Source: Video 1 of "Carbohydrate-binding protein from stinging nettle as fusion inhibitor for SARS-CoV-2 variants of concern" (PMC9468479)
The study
The authors test UDA (Urtica dioica agglutinin), a small carbohydrate-binding lectin from stinging nettle, against SARS-CoV-2 in cultured cells, and ask which step of virus entry, if any, it affects.

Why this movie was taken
It belongs to a split-neongreen cell-cell fusion assay. Human A549.ACE2+ lung carcinoma cells, transfected with the first 10 beta-sheets of mNeonGreen, were plated as a monolayer. HEK293T cells, transfected with SARS-CoV-2 Wuhan-Hu-1 spike and the 11th beta-sheet, were then added on top. Green fluorescence is expected only where both parts share one cytoplasm; grey is the transmitted-light image. Imaging was on an IncuCyte S3 every 20 min for about 24 h; the printed clock (days, hours, minutes) runs from 0d 0h 0m to 0d 23h 40m. Two fields are side by side, without condition labels. They probably compare an untreated co-culture with a UDA-treated one, but the caption does not confirm this or give the side or dose. No scale bar is visible.

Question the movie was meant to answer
Do the cells in each panel fuse, when and to what extent, and do the two panels differ?

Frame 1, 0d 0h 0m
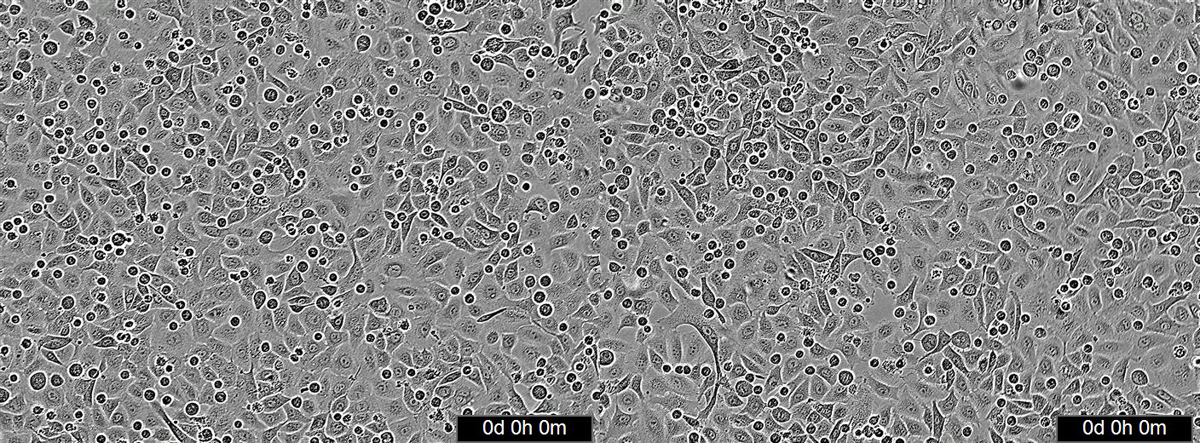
Two cell populations have just been brought together, and neither can fluoresce alone. The spread A549.ACE2+ cells form a nearly confluent monolayer, each flat with a visible nucleus and nucleoli, and carry mNeonGreen strands 1–10. The small, round, refractile cells scattered over them, singly or in short clusters, are most likely the newly added HEK293T cells, which carry spike and strand 11 and have not yet spread. A few larger round cells may instead be dividing A549 cells.

From other work, spike on one membrane binds ACE2 on the other. Proteolytic cleavage then frees S2 to insert its fusion peptide and fold back, pulling the two bilayers together until a pore opens and widens. The cytoplasms mix, the mNeonGreen parts assemble and a chromophore matures, so signal should lag behind the first pores. Repeated fusion with neighbours builds a syncytium. Spike is heavily glycosylated, so a lectin such as UDA could bind its sugars and hinder one of these steps; whether it does is the question here.

Neither panel shows mNeonGreen signal or obvious multinucleate syncytia, so no cytoplasmic mixing is detectable yet. Both fields begin with broadly similar monolayers and many round cells in apparent contact, giving fusion a comparable opportunity in each.

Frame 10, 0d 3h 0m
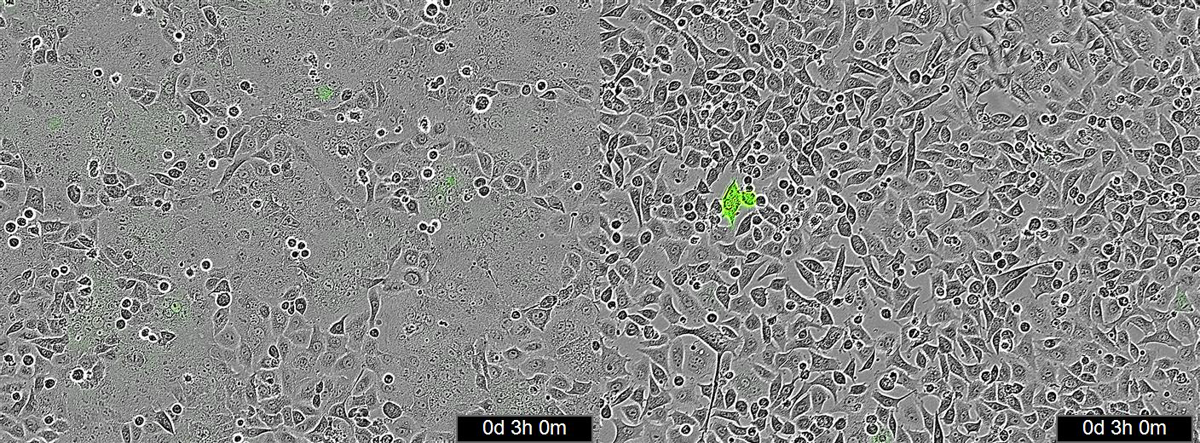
Cells in the left panel are fusing extensively, while most in the right remain separate. By 0h 20m, reconstituted mNeonGreen already marks single cells on the left, so the first pores opened earlier still. The patches then broaden as neighbouring cell borders vanish; total signal peaks near 2h and falls by 2h 40m. By 3h much of the monolayer has become smooth, granular sheets containing many nuclei, with islands of unfused cells between them. The nuclei argue against simple detachment. Many round cells have gone, probably absorbed into the syncytia.

The weak signal there probably reflects dilution: a few donors' strand 11 spreads through a huge shared cytoplasm. In the right panel, one cell brightens steadily until 2h 40m, probably because its mNeonGreen stays in a small volume, and an attached round cell glows too by 3h, suggesting a new pore, although a rounded part of the same cell is possible. Two fainter units appear near the right and bottom edges from about 2h 20m. At the left edge, borders between several cells also dissolve from about 1h 40m, leaving a flat area with several nuclei and no mNeonGreen. This looks like a small syncytium lacking one reporter half, so signal underestimates fusion in both panels. Spike-driven fusion appears restricted, but not abolished, on the right, as expected if that is the UDA-treated field.

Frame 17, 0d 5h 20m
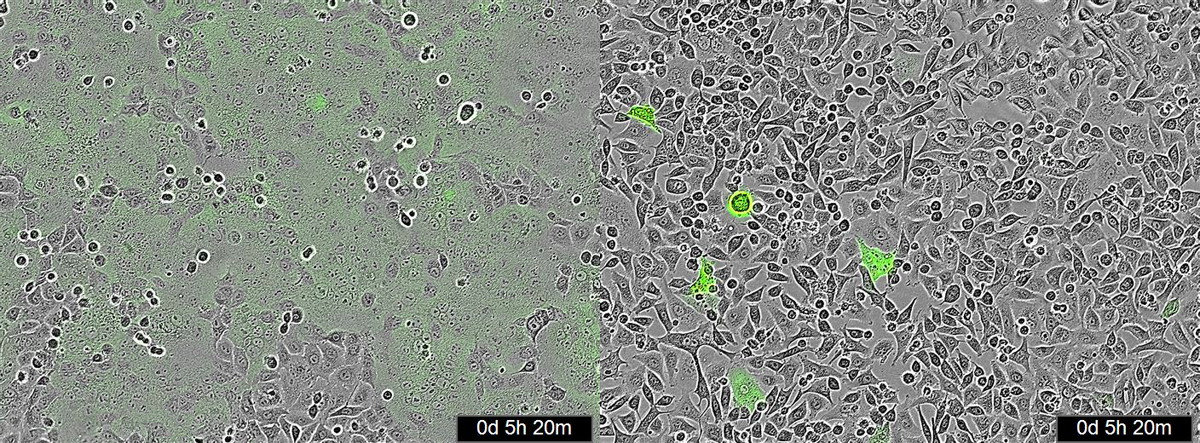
The left syncytia keep absorbing neighbours while mNeonGreen builds up inside them. From about 3h 40m, a diffuse glow spreads through most of the sheet, and bordered cells survive mainly in shrinking islands, largely without signal, such as the one near the bottom centre. Because signal rises even as the shared cytoplasm grows, the earlier dimness probably reflected slow assembly and chromophore maturation as well as dilution.

On the right, fusion continues but does not spread. Four more cells light up, mostly faintly around 3h 40m–4h, then brighten over the next hour or so while keeping distinct borders. That slow rise fits mNeonGreen maturing after a pore has already opened. The faint units at the right and bottom edges, and a new one near the top, stay dim, probably from low reporter input. The dark multinucleate patch at the left edge still shows no signal. Each labelled unit stays compact, probably one or a few cells.

The first bright cell and its round partner become one rounded body by 3h 20m and remain so for two hours without dividing. Coalescence, mitotic delay or early death could explain this. The restriction therefore looks strong but incomplete.

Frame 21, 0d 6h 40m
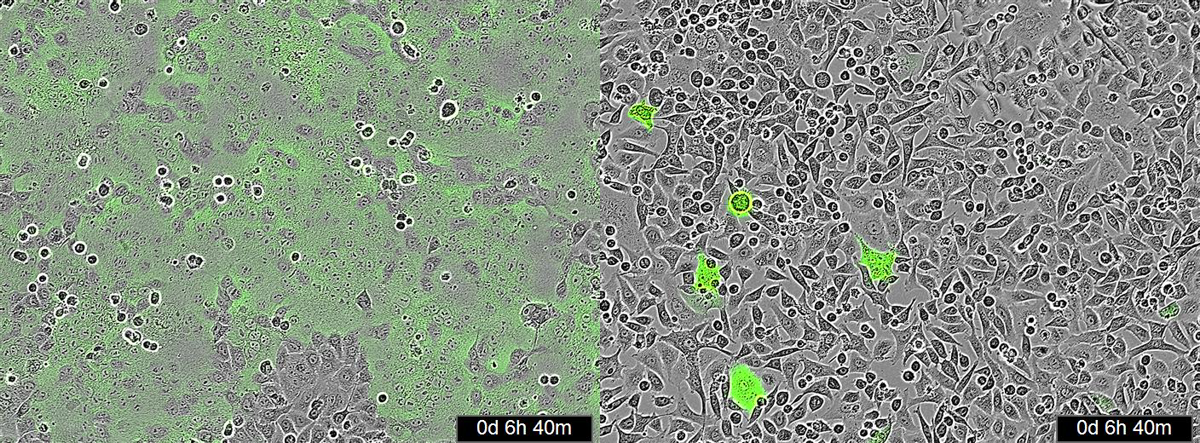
The left syncytia are now mainly accumulating mNeonGreen rather than gaining much new territory. Signal rises across the sheet, while the unfused island at the bottom centre keeps nearly the same outline and stays dark. That fits continued assembly and maturation in cytoplasm that has already mixed. The glow is becoming patchier, with curved bright margins, perhaps because the sheet varies in thickness or consists of several separate syncytia with different donor input.

On the right, the large flat cell near the bottom brightens strongly by 6h 20m without extending into its neighbours, and no new strongly glowing unit appears. Fused cells should carry both spike and ACE2, yet most touching neighbours stay dark, so onward fusion is also limited. Beside one bright cell, a dim flat area spreads around its own nucleus, so it is a neighbouring cell: either fused separately with little reporter, or connected through a narrow bridge that slows mixing. The bright round cell has stayed undivided for over three hours, making normal mitosis less likely.

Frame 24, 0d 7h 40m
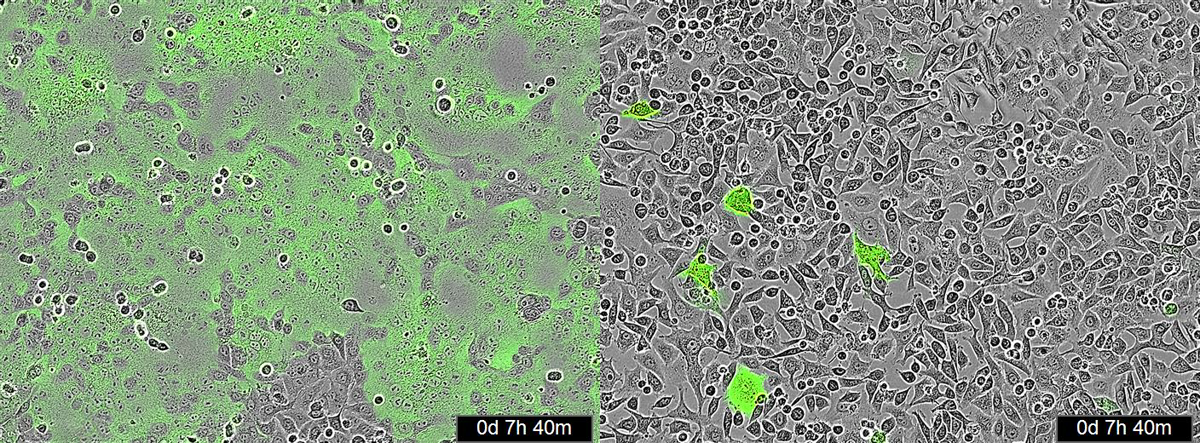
The left syncytia are reorganising internally while mNeonGreen keeps accumulating. Signal rises most in the granular patch near the top, whereas smooth, nucleus-poor areas grow clearer and stay dim, especially at upper right. Cytoskeletal motors are probably sorting nuclei and organelles, with crowded organelles excluding soluble mNeonGreen; locally thin cytoplasm is an alternative. The uneven signal could also mean separate syncytia remain. Fusion itself has nearly stalled: sharply outlined, dark spindle-shaped cells persist for the whole hour amid the sheet, and the bottom island remains unfused. These cells may have too little usable ACE2 or cleaved spike at the contact, or may simply lie above the sheet.

On the right, the bright round cell flattens into an angular shape between 7h 20m and 7h 40m, without visibly dividing. This weakens my early-death explanation and favours reversible rounding, perhaps a delayed mitosis exited without cytokinesis. Other fused cells change shape but remain compact, so they are motile and apparently viable, yet fusion still does not spread.

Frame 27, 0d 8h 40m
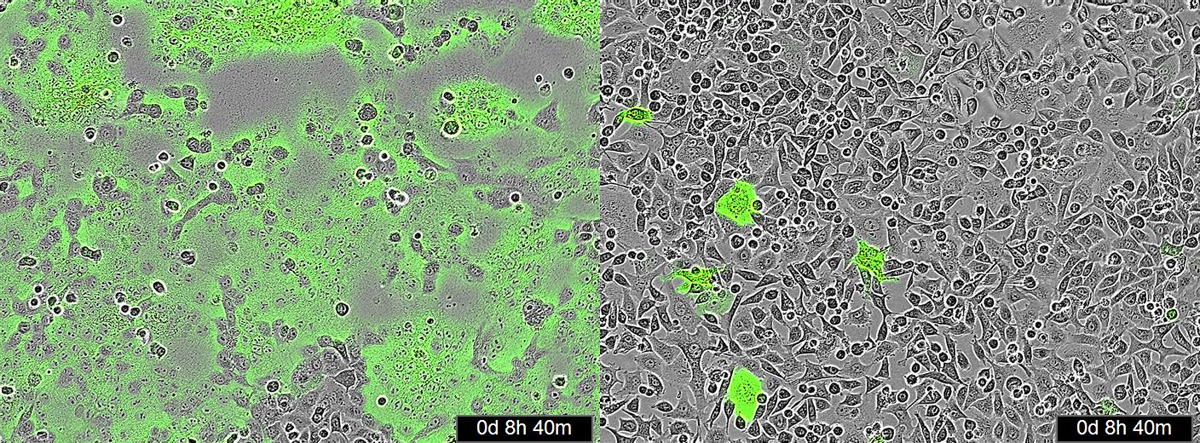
The left syncytia are now pulling apart as sheets. The smooth, dim areas near the top widen and merge into a broad zone without nuclei or mNeonGreen, opening quickly up to 8h 20m and more slowly afterwards. Nucleus-rich cytoplasm beside it draws into brighter, sharper-edged masses, and the upper-right patch becomes a compact island. Actomyosin tension across a continuous cytoplasm, exceeding its grip on the substrate, would explain this; weakening adhesion in stressed syncytia could contribute. This favours thin or absent cytoplasm over my earlier organelle-exclusion idea, although a very thin film may remain. Rising brightness now partly reflects thickening, so it no longer tracks fusion or maturation alone.

Several unfused cells within the sheet round up, probably losing footing as it shifts. The bottom island also narrows, through compaction or fusion at its edge.

On the right, the formerly round cell keeps spreading, further supporting its viability. Two more faint units appear near the right edge, beside the one that has glowed weakly since about 2h 20m, and another appears next to the bright cell with the dim neighbour. These look like late fusions, but the monolayer remains intact and mostly separate.

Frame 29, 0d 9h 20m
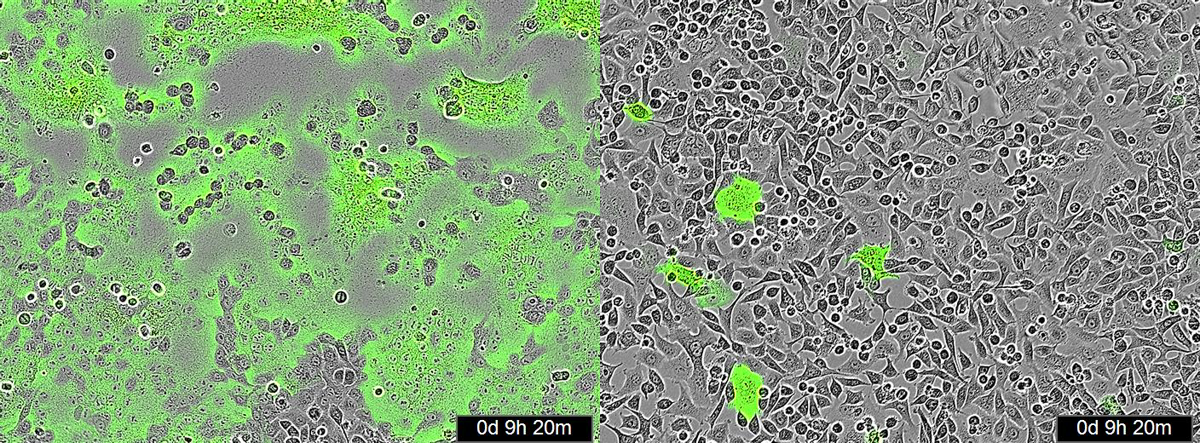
The left syncytia continue to contract, and the thinning now reaches the middle of the sheet. The large clear zone near the top hardly grows, while new nucleus-poor, dim zones open and widen in the centre. Between them, nuclei and granular cytoplasm gather into a new dense patch where mNeonGreen brightens, mostly after 9h 0m. This probably reflects local inward flow and thickening more than new fusion. The upper-right island gains a sharp, concave edge by 9h 20m, as expected of a contractile margin stretched between anchored corners, which strengthens the tension explanation.

Within the sheet, an elongated strand of unfused cells becomes beaded by 9h 0m and then a row of round bodies without mNeonGreen. Several cells in file probably lose their grip as the sheet shifts, although pearling of long processes is possible.

On the right, the formerly round cell flattens beyond its original area, and the other fused cells change outline but stay compact. One of the new units near the right edge slowly brightens, and another faint unit appears near the top. Slow, isolated late fusions therefore continue without spreading.

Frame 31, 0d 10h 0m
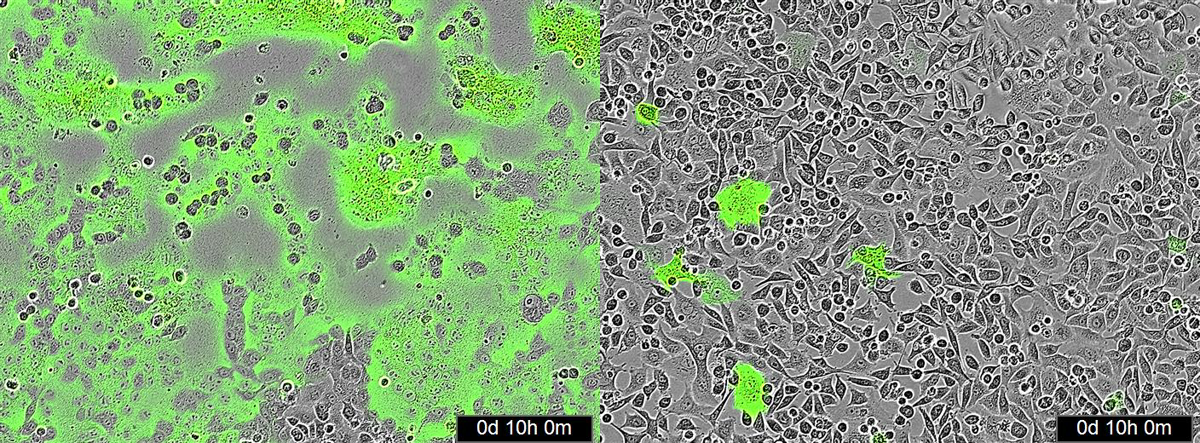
The left syncytium keeps drawing its contents into compact masses. In the central patch, nuclei and granular cytoplasm pack together as mNeonGreen brightens, and the lower boundary becomes smooth and convex by 10h 0m. The clear zones to its left and below join around it, as expected if inward contraction drains the surrounding cytoplasm. The upper-right island's sharp concave edge softens by 10h 0m, perhaps because an anchor slipped or tension redistributed.

Just below the central patch, an unfused cell divides. It is round with a bar resembling a metaphase plate at 9h 20m, becomes two joined daughters by 9h 40m, and these look flatter and more angular by 10h 0m. Neither has detectable mNeonGreen, so a cell can remain separate and healthy enough to cycle beside the syncytium. Some round cells I attributed to lost footing may instead be mitotic.

On the right, fused cells shift shape but stay compact. Faint units near the top and right edge strengthen slowly without enlarging into their neighbours, as expected of mNeonGreen accumulating after contained fusions, so fusion remains restricted.

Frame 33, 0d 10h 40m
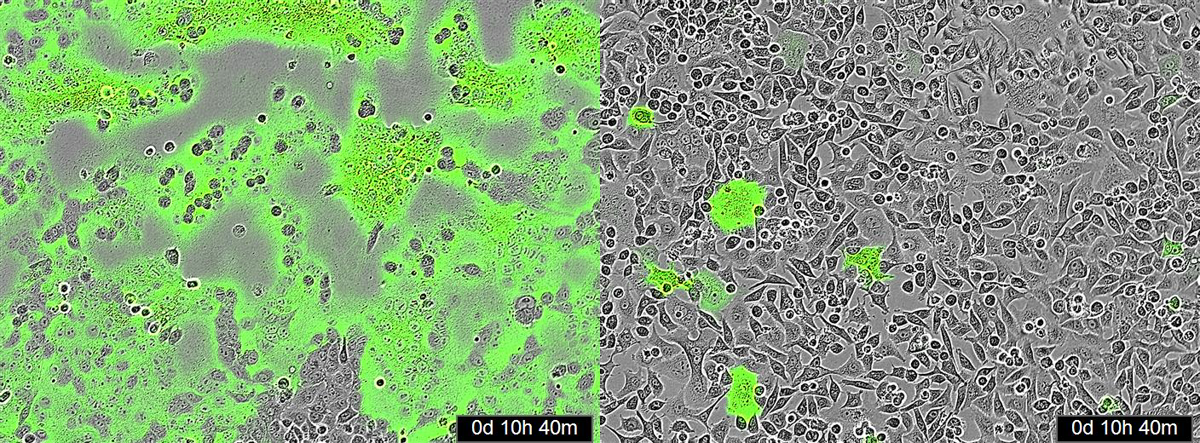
The left syncytium is redistributing under tension, with some cytoplasm moving back into cleared areas. The central patch widens, loses its smooth convex base and becomes angular by 10h 40m, with straighter flanks, as expected if contraction now pulls between a few anchored corners. From its top, a band of mNeonGreen-containing cytoplasm extends upward and splits the large clear zone, developing mostly after 10h 20m. Flow through a surviving thin film or renewed spreading would explain this; either way, thinning is locally reversible. Elsewhere it continues: the clear zone left of centre widens and joins its smaller neighbour.

Of two bright-rimmed bodies in the patch, one disappears and the other fades, perhaps through late absorption or burial in thicker cytoplasm. The newly divided pair moves up to the patch's lower tip and becomes a single slender profile, so I can no longer tell whether both daughters remain separate. The bottom island stays dark and largely intact.

On the right, fusion stays restricted, but the largest unit now covers about twice the area it had as a flat cell at 2h 40m. Flattening may explain this, although quiet uptake of an adjoining cell or two is possible. The other fused cells recruit no obvious neighbours.

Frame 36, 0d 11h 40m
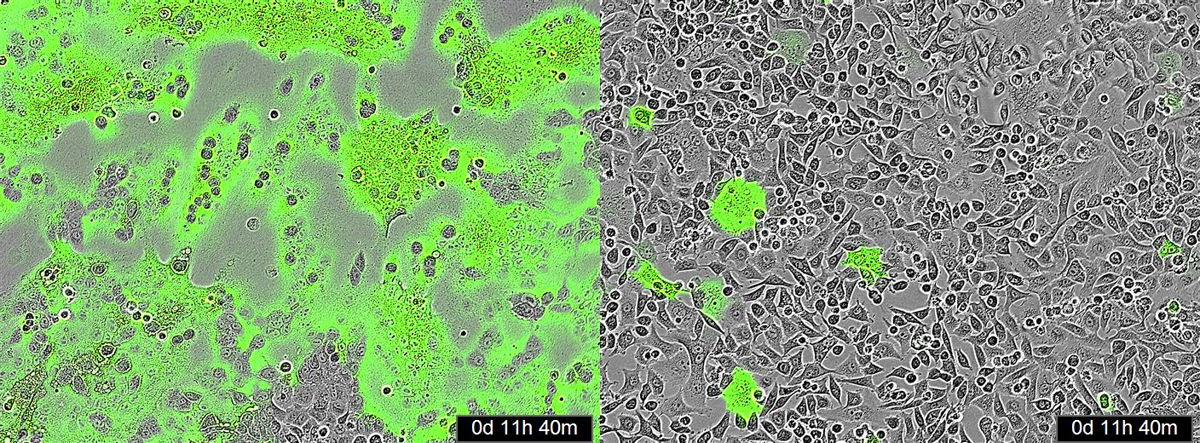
The left syncytium is breaking into separate contractile masses, while thin cytoplasm still bridges some gaps. The upper-right island and the lower-left sheet gain scalloped edges, concave between pointed corners, as expected where actomyosin tension pulls against a few adhesions. The central patch grows broader and denser and keeps a drawn-out lower tip, just where the slender profile of the divided pair lay; the pair may be pinned there or being absorbed. Left of centre, a loose patch narrows stepwise into an oblique, brighter strip, and the round bodies in it move closer into file. Because they travel with the cytoplasm, they are probably attached to it or embedded in it; some that I called unfused cells could be condensed nuclei. Beside the strip, dim granular cytoplasm creeps into the clear zone, supporting local respreading or a surviving film.

The bottom island narrows at its left side, through compaction, overgrowth or slow fusion.

On the right, small units near the right edge brighten further, favouring late, isolated fusions. The bright cell with the dim nucleated neighbour draws away from it, and the link between them stretches to a thin strand. Two cells that keep different signal levels and then part probably fused separately, rather than sharing one cytoplasm. Restriction persists.

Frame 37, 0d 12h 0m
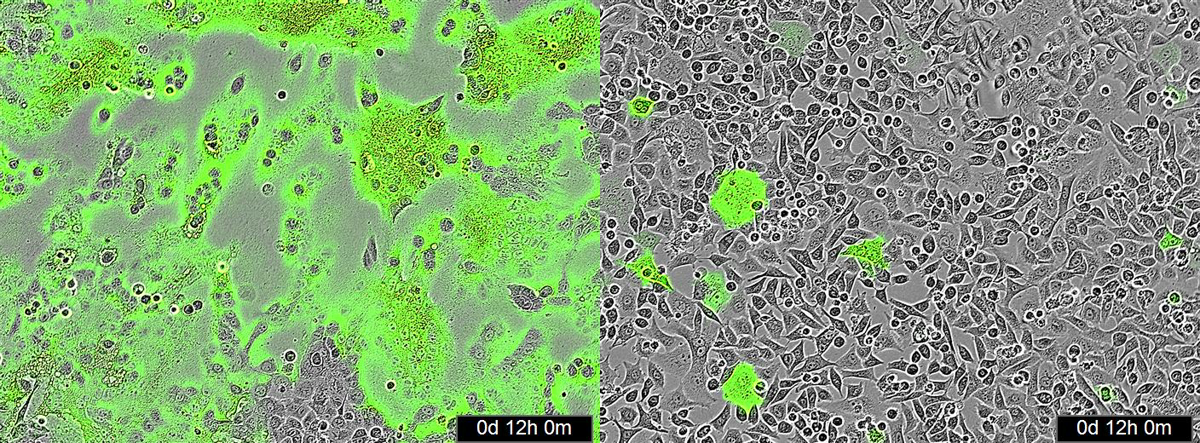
The left syncytium is starting to bleb locally while it keeps redistributing its cytoplasm. The oblique strip bunches at its two ends, where clustered round bodies now sit inside knobbly, bright-rimmed shells. Below and to the left, a body that was smooth-rimmed at 11h 40m gains a similar bubbly border. Strong contraction can tear membrane from the actin cortex and produce such blebs, but they may also be an early sign of death; one interval cannot separate these.

A dark cluster left of the strip loosens: its upper part draws into a sharply outlined clump, while mNeonGreen appears across its lower part, through late fusion or overgrowth by the syncytium. At the upper-left sheet's margin, a lobe with one nucleus-like body becomes nearly isolated in the clear zone. Meanwhile the lower-left sheet's sharp corners soften as dim cytoplasm reaches the gap, as expected if anchors released or the edge respread.

On the right, the bright cell and its dim neighbour separate completely, so they are two units. At the left edge, the flat multinucleate patch, dark since about 3h, begins to glow faintly. It has probably gained its missing reporter half through a later fusion, although very slow accumulation is possible. Restriction persists.

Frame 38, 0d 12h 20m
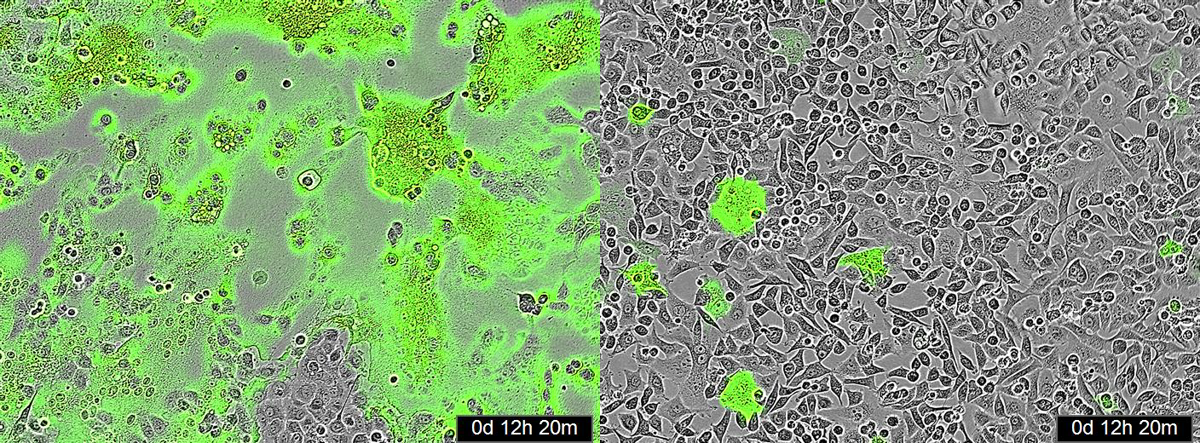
The left syncytium's separate masses are now rounding up, as contraction overcomes some of their remaining anchors. The oblique strip's two knobbly ends draw into distinct, brighter masses, leaving only dimmer cytoplasm between them, and both are studded with refractile bubbles. Similar bubbles appear in the upper-right island. Blebbing is therefore spreading, although some bubbles may be internal vacuoles. In other spike–ACE2 co-cultures, syncytia formed membrane bubbles and tended to rupture at about 12 h (PMC8384103), so this may be a prelude to death. The masses retain mNeonGreen, arguing against gross membrane rupture so far.

The central patch loses its drawn-out lower tip and becomes rounder below, as expected if an attachment released. The nearly isolated lobe also rounds up and brightens, consistent with thickening.

The clump left of the strip shortens around two nucleus-like bodies, trailing a thin process like a retraction fibre. Below it, such bodies now lie in faintly fluorescent cytoplasm without clear cell borders, favouring late absorption, though overgrowth remains possible.

On the right, fused cells remain compact and the monolayer intact.

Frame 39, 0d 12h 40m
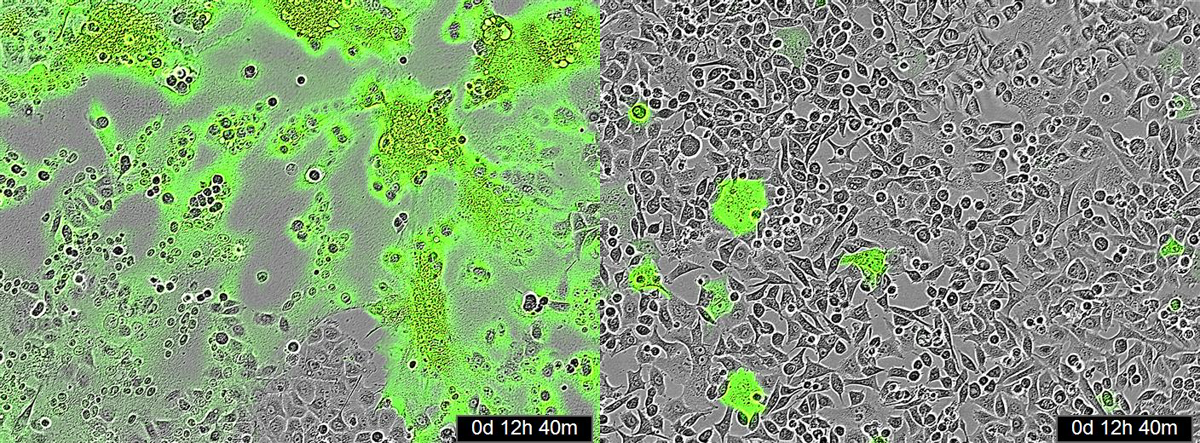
Part of the left syncytium now appears to be failing rather than merely contracting. Across the lower-left sheet, granular cytoplasm smooths out and mNeonGreen halves within one interval, while many nuclei shrink into small, sharply outlined ovals. At the lower end of the oblique strip, the bubbly shell gives way to about ten dark, packed bodies, which favours condensed nuclei over unfused cells. Nuclear condensation with signal loss suggests early death with leakage. Spike–ACE2 syncytia are known to die by caspase-9/GSDME pyroptosis in other cultures (PMC8384103), but no death marker is used here. Sudden flattening or a focus shift could explain some of this. The central patch, upper-right island and right-hand column keep strong mNeonGreen, while the upper-left island has lost about a third since 12h 0m. The change is regional, as expected if these are separate compartments or if failure is spreading from the lower left.

The bottom island's cells spread broad, dark lamellae toward the receding syncytium. Its earlier narrowing was therefore at least partly compaction or overgrowth, not fusion.

On the right, one small fused unit rounds up and the multinucleate patch at the left edge brightens; the others stay compact and the monolayer intact.

